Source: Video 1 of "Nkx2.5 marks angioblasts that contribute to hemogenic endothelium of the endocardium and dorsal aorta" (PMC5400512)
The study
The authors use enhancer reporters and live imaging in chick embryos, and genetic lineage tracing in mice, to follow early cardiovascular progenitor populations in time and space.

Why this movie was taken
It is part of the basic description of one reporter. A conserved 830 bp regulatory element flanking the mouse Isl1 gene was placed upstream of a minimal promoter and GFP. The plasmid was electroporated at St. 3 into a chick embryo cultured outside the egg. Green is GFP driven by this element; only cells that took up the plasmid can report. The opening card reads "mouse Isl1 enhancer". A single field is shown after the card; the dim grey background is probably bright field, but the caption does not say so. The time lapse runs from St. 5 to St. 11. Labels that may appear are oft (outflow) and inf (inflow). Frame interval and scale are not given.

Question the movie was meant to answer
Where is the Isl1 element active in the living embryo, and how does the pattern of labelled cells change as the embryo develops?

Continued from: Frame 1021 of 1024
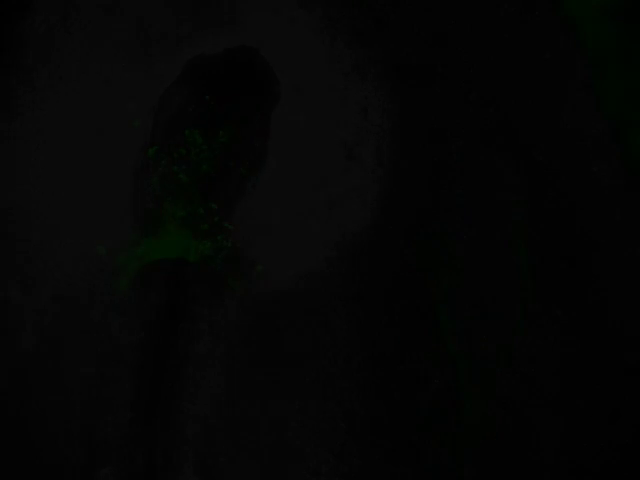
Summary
Chick heart progenitors leave the primitive streak, settle in paired anterior lateral fields and are brought together by foregut folding. GFP marks electroporated cells that have read the mouse Isl1 element, and it persists after transcription stops. At about St. 5 (frames 185-333), no group of cells clearly reports. A sheet, probably definitive endoderm, then spreads forward and squeezes the yolky cap, probably hypoblast, into a thin crescent (337-433). Faint patches appear near the streak by 367; scattered cells show sharply at 385 and again from 427, as focus allows. By 493 most signal lies in two bands flanking the neural plate while the node retreats and the axis lengthens. The bands are joined in front as the labelled cardiac crescent in the image held to 657. Just past St. 8 (733, five somite pairs), the portal retreats, probably as the foregut folds, and reporters gather at the midline. They extend into a column by 765. In the final image, nominally about St. 11 (981), a heart tube bulges to one side, with reporters crowded at the inflow, scattered through the tube and clustered at its forward end. Later frames only fade out. Title, labelling holds and changes of view prevent converting frame number into hours.

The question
The movie answers this partly. At tissue scale, the progression is clear: scattered cells (433), paired anterior lateral bands (493), cardiac crescent (657), midline gathering (733-765), then the inflow arch and heart region (981). The somites and posterior neural axis show little signal. Chick cells can therefore read the mouse element before a heart tube is visible. The time of first activation is uncertain, because GFP must accumulate and focus varies. Dark cells may lack plasmid, and late GFP may be inherited. Single cells were not followed, so crescent-to-heart descent is likely but unproven. Heart mesoderm and foregut endoderm cannot be separated at this resolution.

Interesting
1. Reporters are much brighter at the inflow than in the rest of the tube (981). The portal fold could simply stack cells and include endoderm. But in the companion movie of another embryo, the Isl1 element relative to a co-electroporated Nkx2-5 element is about twice as strong at the inflow as in the tube, which stacking alone would not explain. Longer or stronger activity at the inflow is therefore plausible, unless the Nkx2-5 element is what changes. Sections, a co-electroporated ubiquitous reporter and detection of new reporter RNA would test this.

2. Sparse cells report beside the axis and near the posterior streak at frame 493, yet somites and posterior axis hardly report later. Brief, low-level activation is possible, as are plasmid leakiness, GFP dilution or cells moving out of view. I have low confidence in any one explanation. Photoconversion with a short-lived reporter, compared with a minimal-promoter control, would help.

3. Lateral reporters gather toward the portal as it retreats (733-847); their fading from view after that is a focus change. Folding endoderm may carry heart mesoderm inward, but in mouse embryos the mesoderm also slides over the endoderm (PMC5731822), so active migration may add to it. The gathering is fairly certain; the mechanism is a guess. Tracking both layers in three dimensions, with local inhibition of endodermal contractility, would separate them.

